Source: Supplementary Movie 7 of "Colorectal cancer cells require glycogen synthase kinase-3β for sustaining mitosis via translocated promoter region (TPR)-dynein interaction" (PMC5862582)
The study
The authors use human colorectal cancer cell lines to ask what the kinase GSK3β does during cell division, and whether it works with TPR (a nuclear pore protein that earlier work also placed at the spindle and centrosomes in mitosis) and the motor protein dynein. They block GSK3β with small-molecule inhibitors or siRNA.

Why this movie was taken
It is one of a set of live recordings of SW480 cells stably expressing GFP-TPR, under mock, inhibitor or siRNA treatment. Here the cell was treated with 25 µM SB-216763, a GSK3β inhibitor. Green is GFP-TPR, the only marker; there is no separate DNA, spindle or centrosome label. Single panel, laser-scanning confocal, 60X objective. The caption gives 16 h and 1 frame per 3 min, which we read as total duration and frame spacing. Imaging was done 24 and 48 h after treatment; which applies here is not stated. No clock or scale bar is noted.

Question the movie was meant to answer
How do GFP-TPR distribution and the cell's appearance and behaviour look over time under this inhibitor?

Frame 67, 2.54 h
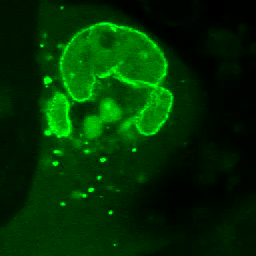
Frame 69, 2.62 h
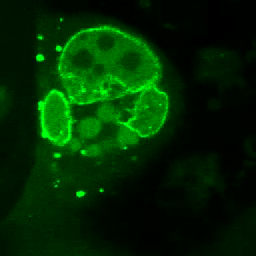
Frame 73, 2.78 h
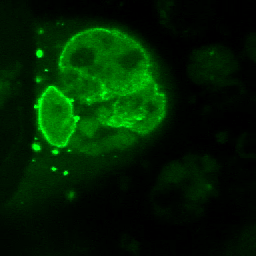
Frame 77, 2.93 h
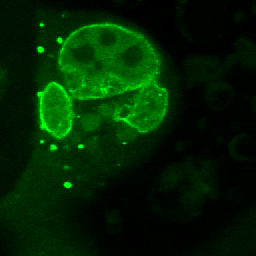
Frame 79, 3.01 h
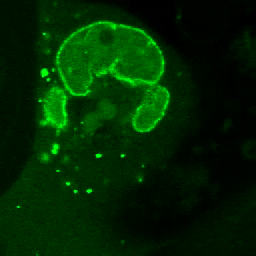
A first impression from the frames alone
Nuclei and envelope wrinkles are organised around one shared centre, as if pulled by a centrosome. Seen: the concave side of the large nucleus and both flanking nuclei surround a common hollow. A TPR-lined ring or spur persists at its apex (frames 79-107), and streaks fan from it across the grainy face (frames 81, 84, 91, 119, 131). Established: in other cells dynein on the envelope pulls folds toward centrosomes, and GSK3β has been reported to phosphorylate dynein and restrain retrograde transport. Inference: blocking GSK3β might raise minus-end-directed pulling in interphase, which would link the odd nuclear shape to the study's TPR-dynein question without needing a failed division. Clustered supernumerary centrosomes after cytokinesis failure would give the same geometry. The centrosome is unlabelled.

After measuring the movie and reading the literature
Nuclei share a hollow; no radial wrinkles detected
In one drug-treated cancer cell a curved nucleus and two neighbours surround a common hollow, but no strong pattern of wrinkles spreading from that hollow could be measured, so the picture looks more like the known result of failed cell division than proof of a pull from a centrosome.

What cannot be tested comes first. This movie has no centrosome, microtubule or lamin label and no perturbation, and no mitosis is recorded. The cause of the nuclear shape is therefore inferred, from one cell.

The grouping is real. In that cell, treated with a GSK3 inhibitor, a large C-shaped nucleus and two smaller profiles surround a common hollow, with a TPR-lined spur at its apex from frame 79 to about 107. The surface texture also recurs: frame 84 matches frames 81 and 91 (r = 0.87 and 0.83).

The proposed fan is not confirmed. Radial order about the apex exceeds two noise SDs in 0 of 6 frames (0.06-0.17), whereas a strong synthetic aster scores 0.82-0.86; a weak one would be missed. On the right the streaks do point to the apex in 6 of 6 frames, which explains the first impression. On the left they run across that direction in 5 of 6. They share one direction overall, but I do not claim true parallel folds: cytoplasm and nucleoplasm away from the grazing plane give overlapping values, one at the same angle, and scan jitter is present. Early changes of the hollow are reversible focus jumps, not motion.

A shared centre around a visible focus appears in 2 of 4 other treated movies, one cell each, and not in the mock GFP-TPR movie. In Movie 3, the same drug in HCT116, centrin foci lie among about six nuclei: 10 of 20 within 27 px at frame 115 and 7 of 12 within 36 px at frame 120. Frame 76 is noisier, 5 of 36 being central, and the foci later scatter while nuclei stay grouped. Clustered centrosomes are thus plausible in the hollow but untested.

The paper favours failed division. It counts multinucleated cells and shows C- and ring-like mitotic chromosomes and grouped nuclei in SB-216763-treated SW480 cells. It argues against raised dynein pulling: dynein falls on blots, is reported lost from mitotic centrosomes, and tubulin in treated multinucleated cells is mainly peripheral. Supplementary Figs 3, 6 and 8 were read only as legends.

I commit to failed mitosis with possible central centrosomes at about 65%, ordinary microtubule tension on a soft nucleus at about 18%, and drug-raised pulling at about 5%. The source paper, the nearest I opened, already covers the multinucleation; what remains is one cell's geometry. An abstract on mitotic slippage describes microtubule-deformed soft nuclei. Centrin, tubulin and lamin labels in z-stacks, with acute nocodazole or dynein inhibition, would decide.

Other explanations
1. Drug-raised dynein pulling from a centrosome (first reader): about 5%. For: grouping, apex spur, right-hand streaks pointing to the apex in 6 of 6 frames; GSK3-dynein phosphorylation cited by the paper. Against: left-hand streaks crossing that direction in 5 of 6 frames; no steady deepening; dynein reported and seen by eye to fall on the blots, including SW480 with SB-216763; authors report dynein lost from centrosomes, in mitotic cells; alpha-tubulin in treated multinucleated cells mainly peripheral (few representative cells). p150 in HCT116 with SB-216763 does not clearly fall, so the dynein argument is not uniform.
2. Ordinary microtubule tension on a soft post-slippage nucleus, not raised by the drug: about 18%; compatible with a failed mitosis. For: abstract of PMC13672370, centrin foci in Movie 3. Against: no overall radial order. 
3. Passive indentation by Golgi, vacuoles or the GFP-positive bodies in the hollow: about 7%. For: bodies visible at 67-79. Nothing decisive against.
4. Other, about 5%. Artefact explains the focus-dependent 'grainy face' and part of the streak direction, not the grouping.

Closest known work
Nearest paper opened: PMC5862582 (source paper). Same: drug, SW480, grouped multiple nuclei, extra centrosomes. Left as new: only the description of one hollow with an apex spur in one cell; no mechanism. 
Not opened, abstract or opening only: PMC13672370 (mitotic slippage gives soft nuclei deformed by microtubules; closest mechanism, no GSK3 link in the abstract); PMC4543981 (GSK-3b inhibitors, centrosome dysregulation and mitotic catastrophe); PMC1976608 (GSK-3 inhibitors and chromosome instability); PMC4350100 (nuclear lobulation from defective reassembly after YB-1 loss); PMC516025 (cytoskeleton and lobulation in HL-60); PMC2850381 (BICD2/dynein at nuclear pores in G2).

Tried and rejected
Free search for a convergence point: best centres lay near or beyond the far left edge, as for a one-directional field (some masks there included the left nucleus, repeated with better masks). Lower apex: radial 0.01-0.19, the 0.19 at frame 128. Within 35 px only: -0.01 to 0.13. Claim that the streaks are truly parallel folds: not kept, because controls overlap. Hollow deepening as pulling: rejected, focus jumps. Single brightest centrin peak as cluster centre: unreliable. Search for donut-shaped nuclei: no relevant paper.

